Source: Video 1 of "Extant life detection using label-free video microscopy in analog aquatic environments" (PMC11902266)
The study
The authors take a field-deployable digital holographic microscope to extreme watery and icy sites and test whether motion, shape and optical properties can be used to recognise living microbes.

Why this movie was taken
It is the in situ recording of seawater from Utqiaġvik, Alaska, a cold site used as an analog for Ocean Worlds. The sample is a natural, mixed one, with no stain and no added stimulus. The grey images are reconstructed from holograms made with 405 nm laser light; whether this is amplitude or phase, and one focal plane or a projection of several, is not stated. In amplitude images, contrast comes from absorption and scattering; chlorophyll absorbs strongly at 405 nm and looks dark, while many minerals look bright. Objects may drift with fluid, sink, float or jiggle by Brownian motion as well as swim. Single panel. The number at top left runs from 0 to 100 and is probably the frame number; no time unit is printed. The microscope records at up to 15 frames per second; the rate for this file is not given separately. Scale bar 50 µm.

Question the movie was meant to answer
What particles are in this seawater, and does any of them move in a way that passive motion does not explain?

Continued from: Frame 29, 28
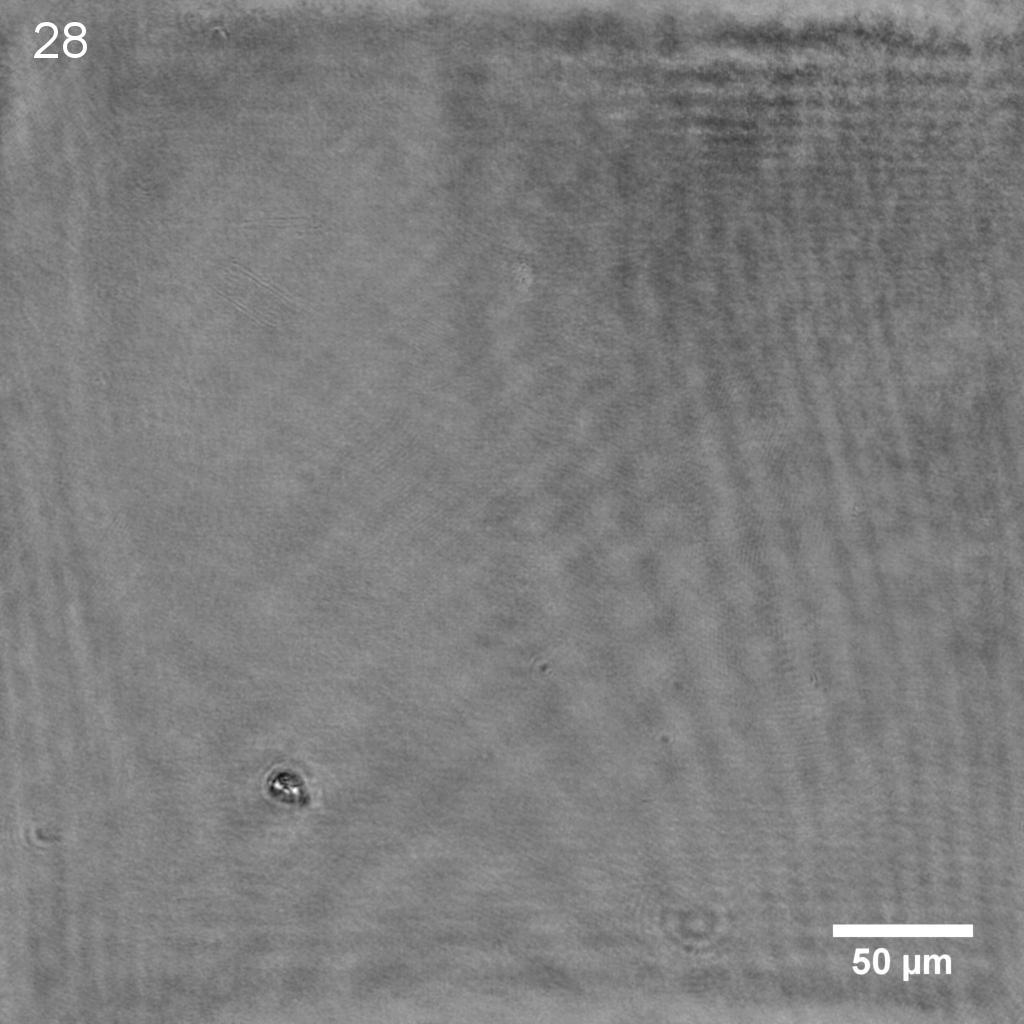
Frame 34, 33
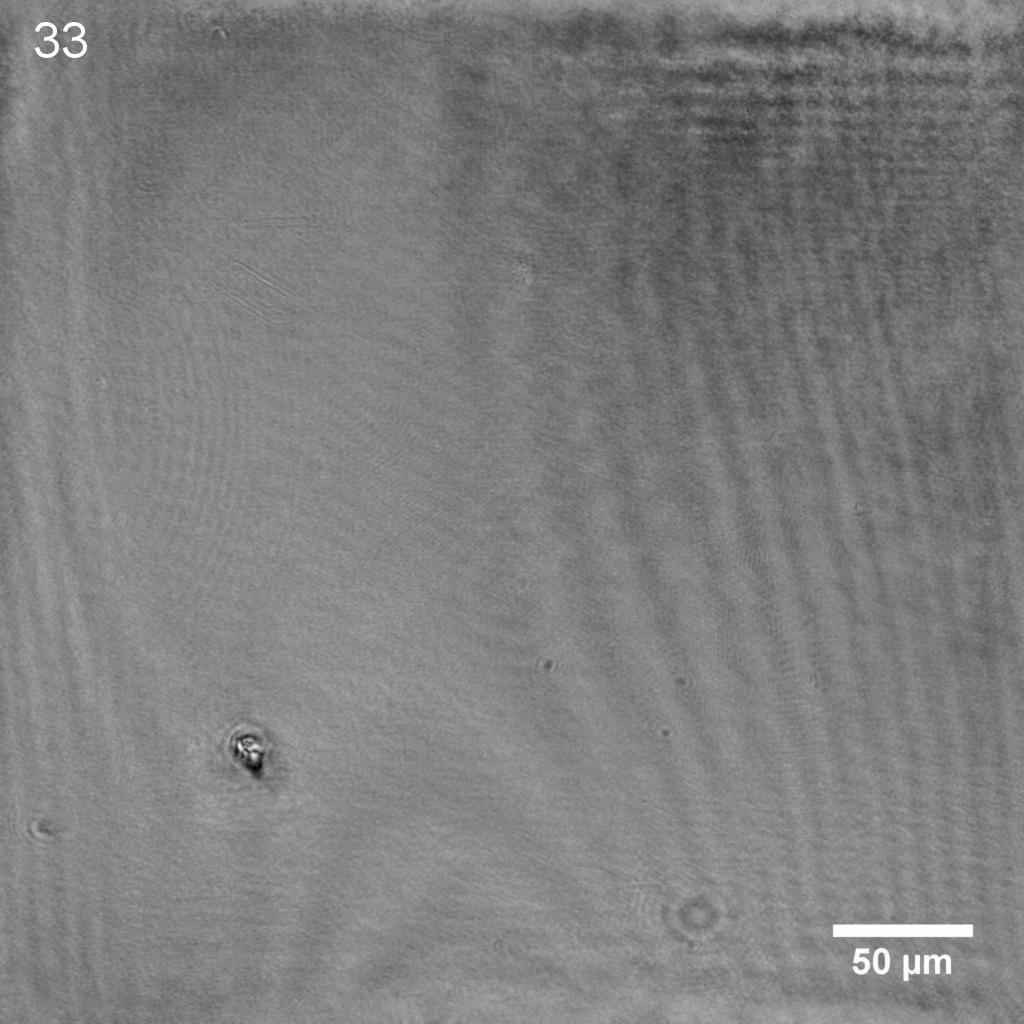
The large particle is still under way and turning gradually, as a flagellate does when it steers by asymmetric beating or swims along a curved, possibly helical, path. It covers about 17 µm in five frames, and its ordinary steps of about 2.5–3.5 µm match or slightly exceed those of the previous run. Its long axis swings roughly 30°, with the blunt end leading, and its course bends about 20° in the same sense, extending the turn noted at clock 28.

Faint neighbours drift only about 2–4 µm. Part of that drift lies along one component of the particle's path, but the other component is not shared, so local flow explains only a minority of its travel unless depths differ. One step is nearly twice the others, and the drifters' step doubles with it, so a dropped frame explains it better than a brief burst.

The bright interior also rearranges, probably by rolling. Continued coupling of body axis and heading supports swimming over a sinking grain, although flagella remain unresolved.

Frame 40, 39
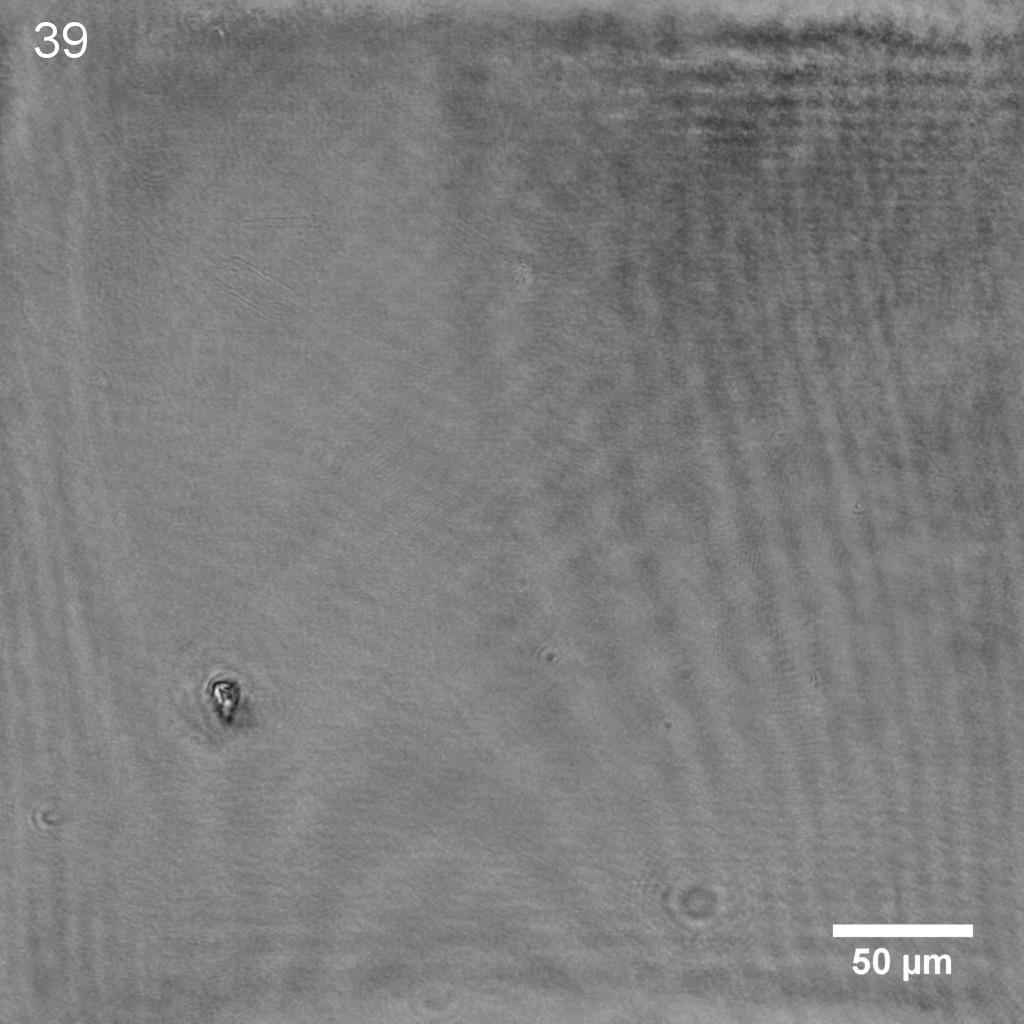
The large particle travels fast at first and then slows, as a flagellate can do by beating less strongly. It covers about 16 µm in the first three frames but only 5–7 µm in the next three. Missing frames exaggerate the contrast, because its 9 µm first step coincides with a doubled step of the drifters.

Timing does not explain all of it. The drifters can serve as a clock: they move about 2.2 µm during the first half and 1.5 µm during the second, so the large particle's travel falls from about seven times theirs to about four times. Because viscosity stops a cell almost at once, the remaining motion would need continued propulsion or flow. Drift in roughly its direction may carry a growing share, and a change of local flow could still mimic some of the slowing.

The long axis swings roughly 20°, mostly during the fast phase, while the course bends the same way with the blunt end leading. That continues to favour steered swimming, though no flagella are resolved.

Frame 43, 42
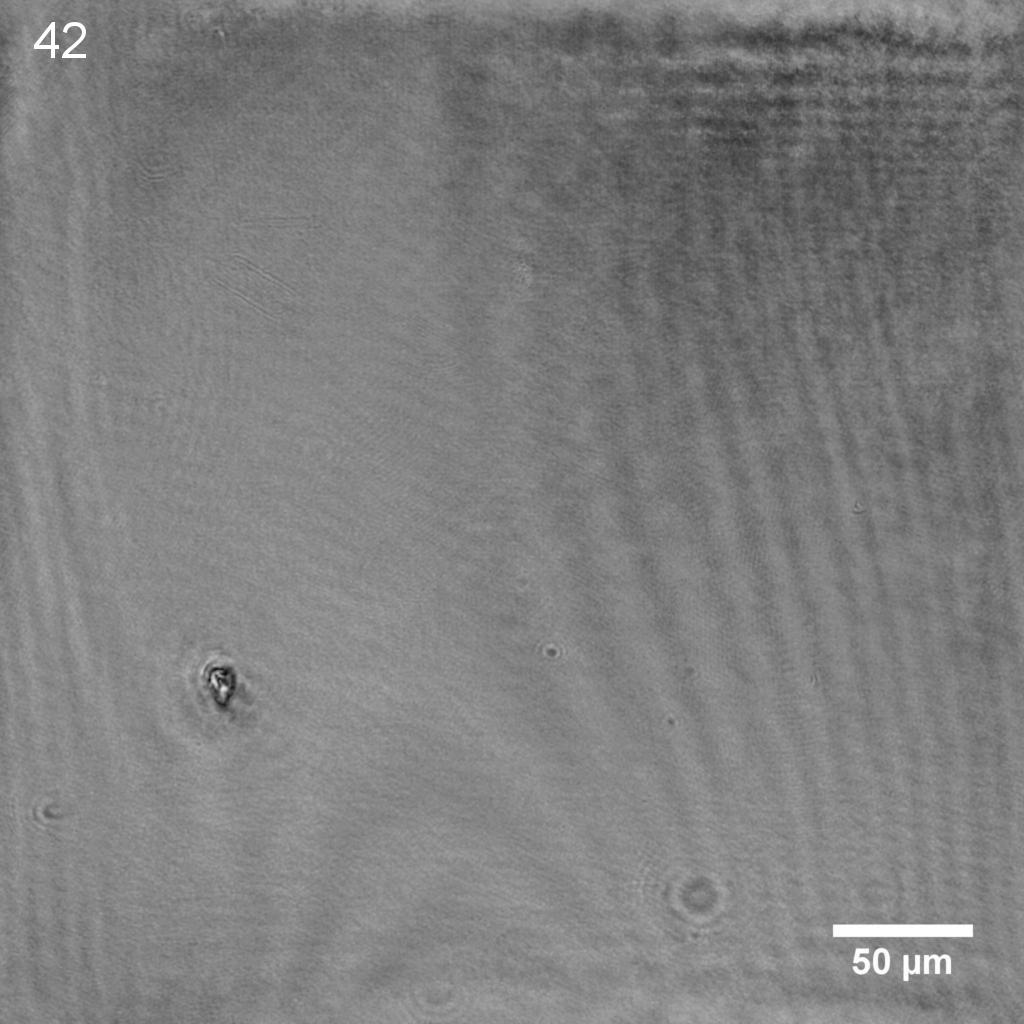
The large particle continues slowly on a nearly straight course, with its blunt end leading, as a flagellate would with weak but continuing propulsion. It covers about 5–6 µm in three frames, nominally 28 µm/s, and its long axis hardly rotates, so the earlier turn has largely stopped.

Several faint neighbours shift about 2 µm, mostly in the same direction. If they share its depth, drift supplies roughly a third of its travel, and about 4 µm, or 20 µm/s, is its own.

Most of the travel falls in the middle frame interval, when the drifters also make by far their largest step. A longer gap between frames explains that better than a burst of flagellar beating. Over the whole interval the particle moves only about three times as far as the drifters, compared with about seven times before it slowed, so the slowing at clock 39 is not just a timing effect.

The bright interior still rearranges, probably through slight rolling or a change of depth. Swimming remains favoured from the earlier steered path, but this slow stretch alone adds little, since a sinking grain carried by drift could look the same.

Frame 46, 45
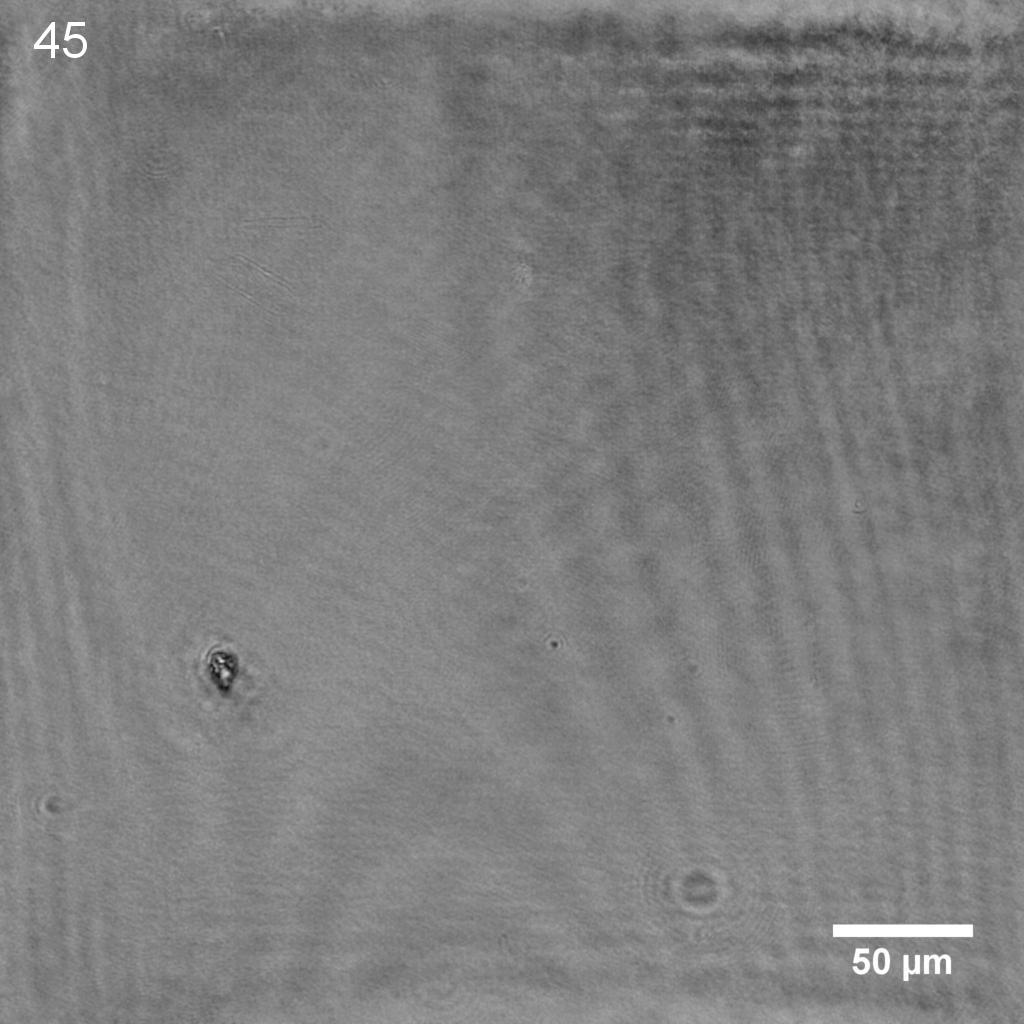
The large particle now moves little faster than the water around it, so if it is a flagellate, its propulsion is weak in this plane. Its centre shifts about 5 µm in three frames, nominally 24 µm/s, with the blunt end ahead and almost no rotation of the long axis. Three well-separated neighbours move about 2.5–3 µm in nearly the same direction. Their similar shifts suggest a shared current rather than sinking, which would usually sort particles by size and density.

If these neighbours mark its flow, drift supplies about half of its travel, leaving about 2 µm, or 10 µm/s, of its own. That could be slow swimming, partial sinking or faster flow at its depth. Its middle step is the smallest, as is a neighbour's, so timing or flow probably sets that unevenness.

The bright interior rearranges again, probably through slight rolling or refocusing. This interval neither supports nor contradicts the case for swimming built on the earlier turns.

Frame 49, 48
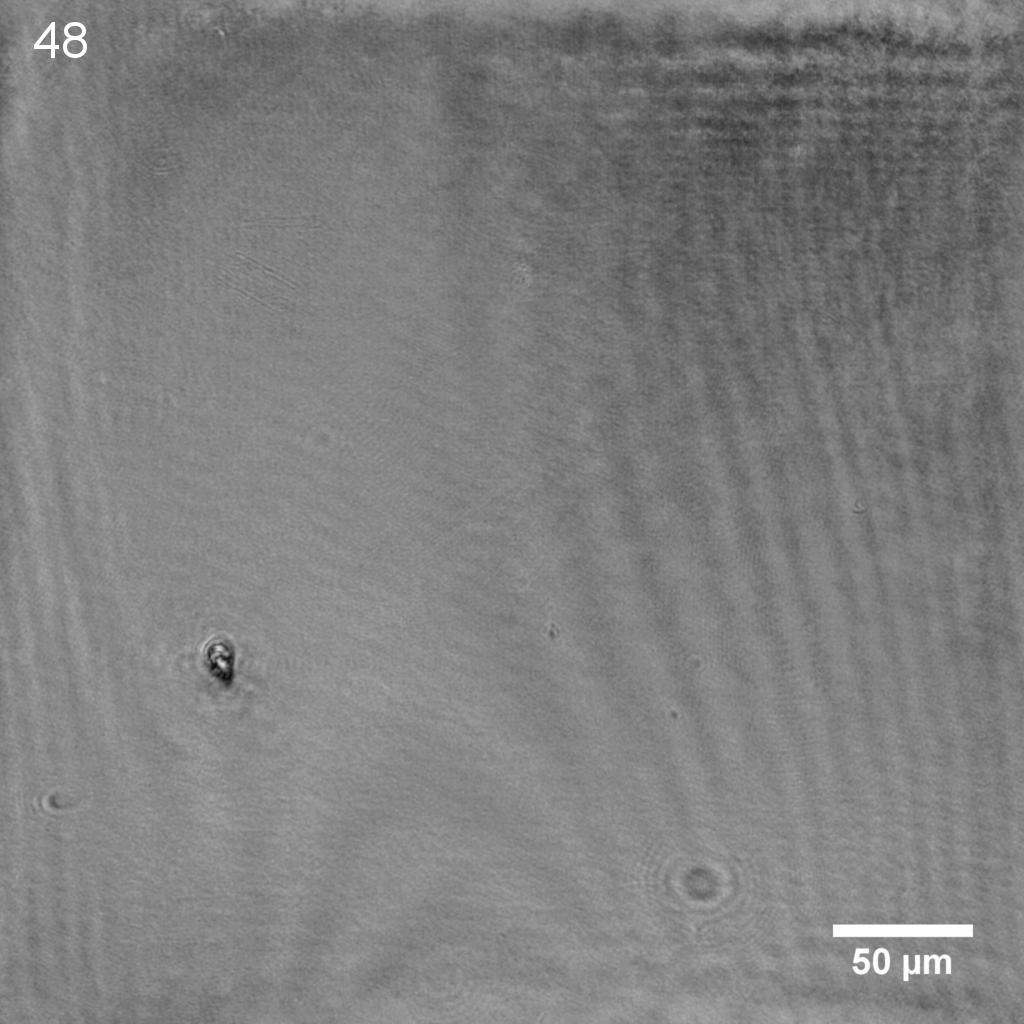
The large particle now makes almost no progress of its own along its body axis, so a living flagellate would be pausing or swimming weakly in this plane. Its centre moves about 3 µm in three frames, nominally 15 µm/s. Several well-separated neighbours share a drift of about 2–2.5 µm, enough to supply nearly all of its forward motion. One small dark neighbour outpaces it, moving nearly 5 µm and losing contrast. That probably reflects a change of depth and perhaps faster flow there; it does not by itself show swimming.

In the last frame the large particle tilts roughly 10–15° and shifts slightly sideways, against the sideways part of the shared drift. Thermal rotation should be far smaller, so this could be an active reorientation. But its outline and bright interior change at the same time, so rolling or out-of-plane tilting could mimic part of it. The slowing fits a swimmer with variable propulsion better than a grain sinking steadily, though the sinking direction remains unknown and no flagella are resolved.

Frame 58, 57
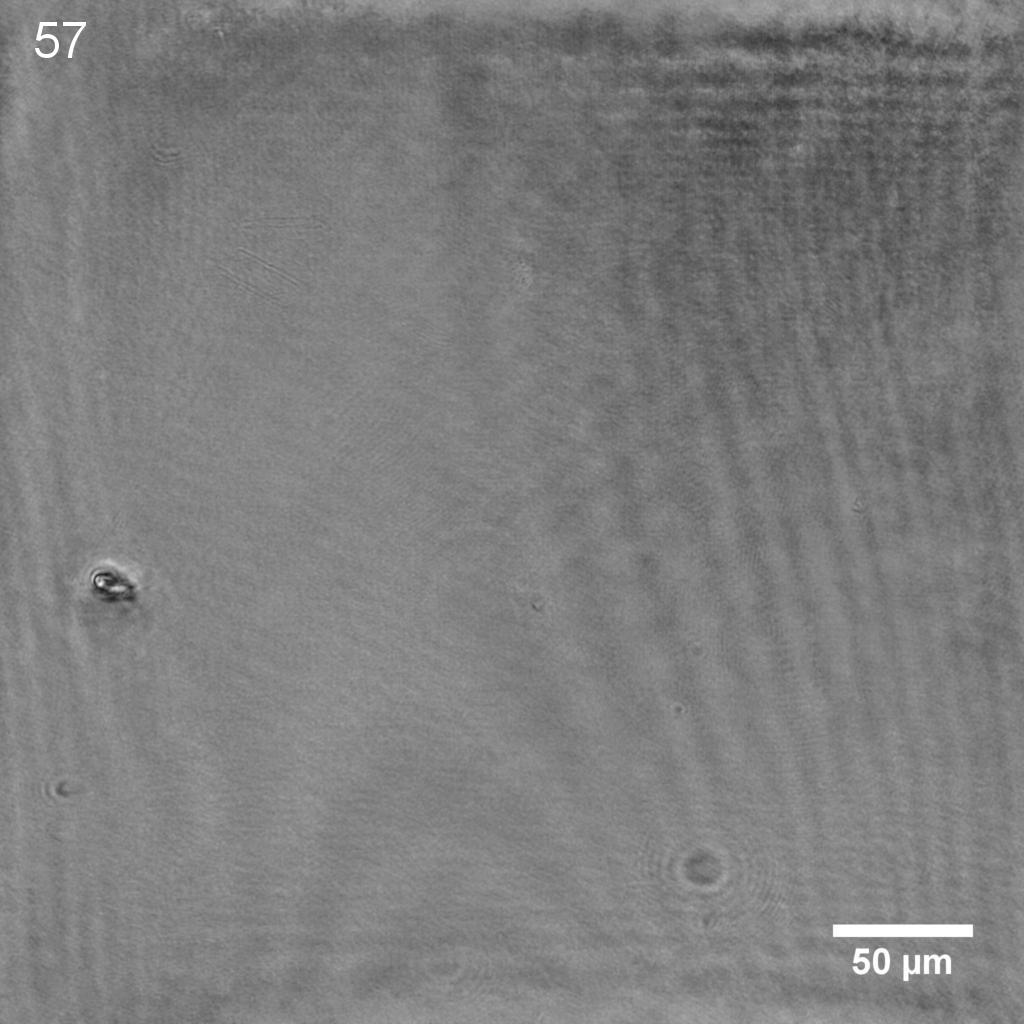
The large particle makes the movie's clearest turn-and-go manoeuvre so far, as a flagellate does when it reorients and then restores its propulsion. In the first two frames its long axis swings roughly 50°, and it then runs fairly straight with its blunt end leading. It covers about 48 µm in nine frames. One 14 µm step falls where the drifters' step is about four times normal, so frames are missing there; the other steps, about 4–5 µm, give roughly 65 µm/s at 15 frames per second.

Most neighbours move only about 2–6 µm, and the nearest drifts slightly against its sideways travel. One small dark neighbour moves about 10 µm on a course of its own and changes focus, perhaps in different flow at another depth or under weak propulsion. Timing cannot explain why the particle, which barely outpaced its neighbours before clock 48, now travels about ten times as far as they do: missing frames would lengthen their paths too.

Near-pause, turn and renewed travel on a new heading are hard to reconcile with steady sinking. Active swimming is now strongly favoured, although flagella remain unresolved and depth-dependent flow cannot be fully excluded.

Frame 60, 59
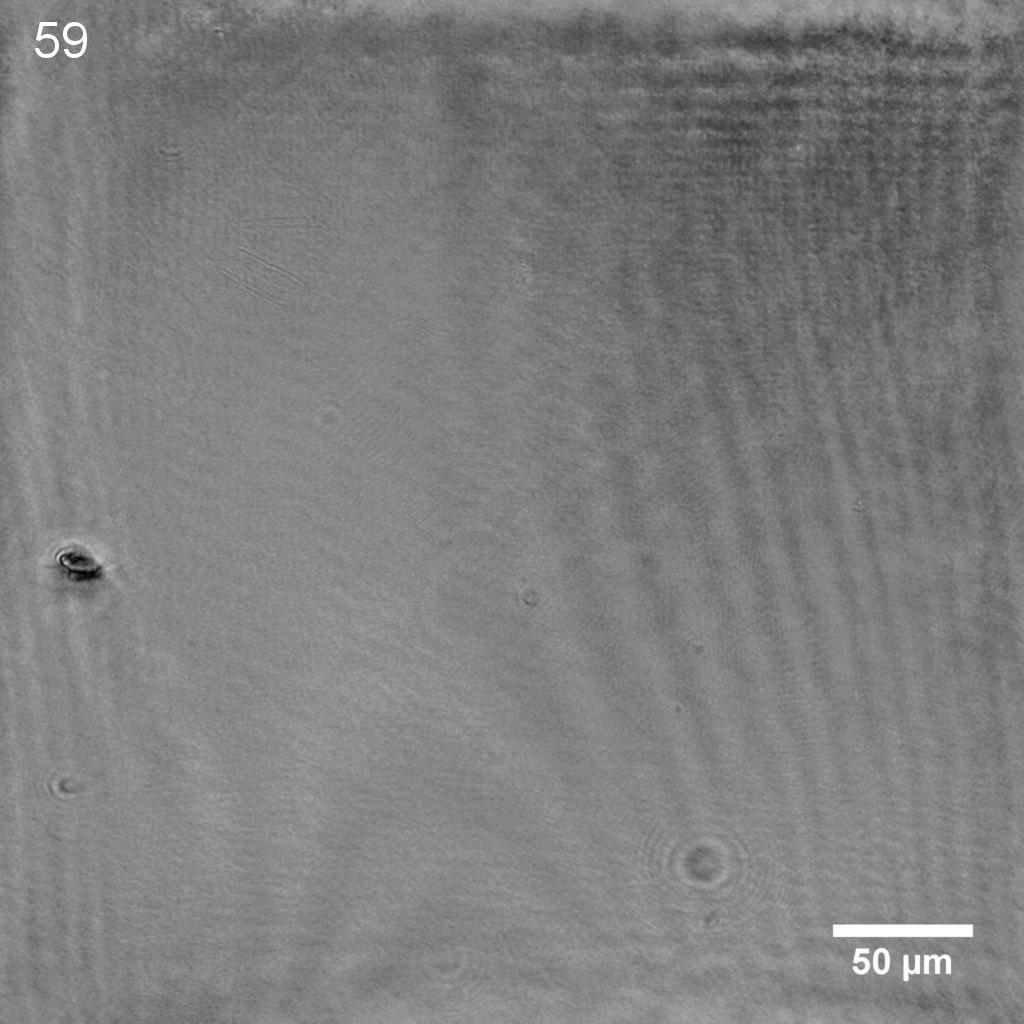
The large particle keeps up its run on the heading it took after the turn, as a flagellate does once its propulsion is steady. It moves about 14 µm in two frames, almost along its long axis, with the blunt end leading.

The first step is more than twice the second, and the drifting neighbours' steps differ by at least as much, so the larger one probably spans missing frames rather than a stronger stroke. Judged by the second step, about 4 µm, the cell is swimming at roughly 55–60 µm/s if the rate is 15 frames per second, close to its pace since the turn. Most neighbours shift less than 2 µm in total, and the nearest moves against the sideways part of its course. One central particle shifts about 3–4 µm partly in the same direction, so some shared drift remains possible.

The bright interior shrinks and the lower flank darkens, probably through rolling or a depth change rather than altered pigment. Maintained axial travel supports swimming, without adding a new manoeuvre.

